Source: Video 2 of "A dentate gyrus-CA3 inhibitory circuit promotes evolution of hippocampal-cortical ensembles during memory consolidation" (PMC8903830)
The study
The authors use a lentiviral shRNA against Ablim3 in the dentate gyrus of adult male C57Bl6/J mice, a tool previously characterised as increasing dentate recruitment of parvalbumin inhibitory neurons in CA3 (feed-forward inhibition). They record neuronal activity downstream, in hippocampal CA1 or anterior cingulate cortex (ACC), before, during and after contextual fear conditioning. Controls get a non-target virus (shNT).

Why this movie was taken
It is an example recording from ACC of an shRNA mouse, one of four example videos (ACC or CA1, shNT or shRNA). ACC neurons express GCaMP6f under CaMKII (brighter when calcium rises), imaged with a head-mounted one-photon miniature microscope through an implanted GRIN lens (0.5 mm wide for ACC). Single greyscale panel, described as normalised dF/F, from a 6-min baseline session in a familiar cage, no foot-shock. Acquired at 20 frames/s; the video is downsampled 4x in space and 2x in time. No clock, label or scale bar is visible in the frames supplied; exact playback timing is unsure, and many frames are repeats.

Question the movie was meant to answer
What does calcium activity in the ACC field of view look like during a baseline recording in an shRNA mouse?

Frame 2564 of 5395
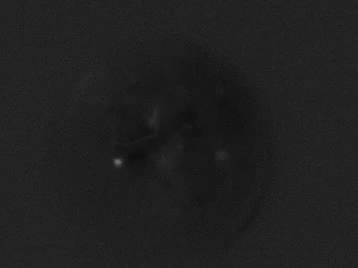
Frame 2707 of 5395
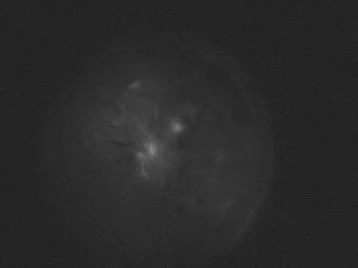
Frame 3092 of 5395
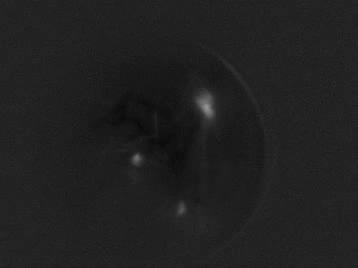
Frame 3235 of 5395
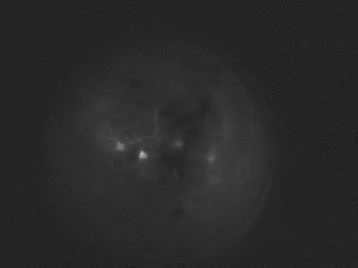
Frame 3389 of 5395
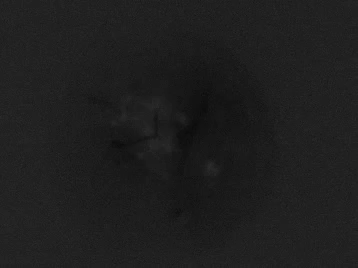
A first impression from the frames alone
One neuron seems to fire mainly when the surrounding tissue is dim. A sharp spot at apparently the same place lights at 2564, 2619, 4621, 4929 and 5237, all with low diffuse signal. It does not stand out in brighter frames such as 1233, 1904, 3235, 3983, 5028 and 5083. The notes describe bursts of about four to six seconds here while neuropil is low. At 2564 it is bright against the area outside the lens, so contrast reversal alone is a poor explanation. Neurons that oppose the local population ('soloists') and cells preferring quiet states are known from other cortex (established knowledge). That this cell is one is inference. The frames are selected, so chance and easier detection on a dark background are real alternatives.

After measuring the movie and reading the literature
One cingulate neuron favours dim tissue, another leans
In one six-minute recording from one mouse, the cingulate neuron first picked out has its largest bursts when the surrounding glow is low but in only 5 of 8 bouts, which chance could give, while a different neuron in the same field does so in 12 of 13 bouts.

What speaks against the finding comes first. The named neuron fires below the median background in 5 of its 8 bouts, and when each bout counts once the bias is not significant (p=0.12-0.33 for field background). At frame 577 it fires clearly while the tissue and its neighbours brighten. The five frames that suggested the pattern are four bouts, partly their fading tails. No movement or pupil record comes with the video, so the cause cannot be tested.

What remains is a lean. The spot is one cell, fixed to a pixel. Its largest and longest bursts fall in dim tissue: it is active in 23% of the dimmest quarter and 5% of the rest. Weighted by burst size the bias passes a test corrected over 71 cells after slow fading is removed (p=0.019), but not before (p=0.19). I put a true preference at about 45%.

The simple artefacts are not the answer. Copies of its larger bursts added to the real movie are always found in bright tissue, although small ones can be missed. Its brightness when silent barely follows the background. Cells do not shift sideways between dim and bright periods, and their apparent size does not change, a rough check on focus.

Most neurons in this field are more active in bright periods, with event counts rising from 0.64 to 1.46 per sampled frame. Scanning all 71 shows one clear exception, a different neuron at (178,212). It fires below the median background in 12 of 13 bouts after detrending and 11 of 13 before (p=0.0017 each). It does so against other cells' activity too, in 10 of 13 and 11 of 13 bouts, and it survives correction over the field (p=0.002). Against its immediate surroundings it is weaker, 8 of 13 before detrending, and it has a bright-period exception near frame 4060. So the idea of an opposed neuron is supported here, but by another cell than the one proposed.

A group of such cells is not established: 4 of 71 lean this way after detrending and 3 of 71 before, the latter within chance. None of three other movies has a cell passing correction both ways; the control cingulate movie has 6 of 73 after detrending and 1 of 73 before. Nothing can be attributed to the shRNA.

The source figures opened do not plot this. The nearest opened paper describes weakly coupled soloists in monkey visual cortex. What is left as new is one opposed cingulate neuron in one mouse.

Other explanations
1) Chance: few long bursts falling on a few dim stretches, in a cell chosen from stills. For: 5 of 8 bouts, p=0.12-0.40 across field and population measures; raw corrected p=0.19. Against: detrended corrected p=0.019; detrended leave-one-out all p<=0.014. About 50% for the named cell, about 5% for the second.
2) Easier detection in dim tissue. For: at amplitude 25, 98% dim versus 86% bright; events of 15 mostly missed everywhere (7%, 2%, 0%). Against: 45 and 90 always found. Could hide small bright events of the named cell; injection was not done at the second cell, whose peaks are 10-44. Under 5% as the main cause.
3) Contrast reversal from normalisation. For: vessels do reverse and the second cell is a dark dot when silent. Against: flat silent baselines; frame-to-frame changes uncorrelated with background (0.00, -0.06). Under 3%.
4) Bleaching or drift. For: background falls from about 80 to 20-35. Against: survives detrending and dropping the first 1,000 frames. About 5%.
5) Brain or focus shift. Lateral shift 0.05+-0.04 and 0.01+-0.03 px in 48 cells. Axial proxy: blob area 40 px dim versus 42 px bright in 43 cells, p=0.80; indirect, so about 4%.
6) Different cells at these frames: rejected by position, although a neighbour near (124,159) is lit at 586.

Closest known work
Nearest opened: PMC13171287, macaque V1/V4 neurons from strongly coupled choristers to weakly coupled soloists, related to ON and OFF population states. Same: cells differ in how they follow population state. Differs: spikes, visual cortex, and soloists are weakly coupled rather than opposed. It cites Okun 2015, which I did not open.
PMC6137342 (opened): mouse V1 sparse-firing soloists; weak coupling, no opposed cell in the passages read.
PMC6450901 (opened): rat motor cortex, weakly coupled neurons track body movement; spikes.
PMC8853659 (opened): human MEG, pupil-power correlations including ACC; not single cells.
PMC8765756 (abstract only): monkey ACC pairwise correlations and locus coeruleus.
PMC10495430 (abstract only): fly brain, neurons correlated or anticorrelated with running.
PMC10783789 (abstract only): mouse prefrontal one-photon imaging, coping-tuned cells.
Left as new: one opposed, not merely uncoupled, excitatory-labelled ACC cell in one freely moving mouse.

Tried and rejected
Tests the claim needs. Same position: passed (4). Circular shift, activity-weighted: passed uncorrected; correction passed detrended, failed raw (8, 26). Equal weight per bout: failed for the named cell, passed for the second (26, 37). Alternative state measures (other cells' activity, local surround) and halves: named cell mixed, second cell holds, weakest p=0.078 in one half for the detrended local surround, and 8 of 13 bouts for the raw local surround (37). Injection at the named cell: passed above 45 (9). Contrast reversal, lateral and axial shift: no support (31, 36, 37). Cannot be run here: CNMF-E at full rate, movement or pupil alignment, a second session of this mouse.
The same shift test finds 11-13 bright-preferring cells of 71 here, so it can find coupling (26). I first suspected (178,212) was a reversed static spot; its sharp repeated transients and flat silent baseline argue against that (31, 35).

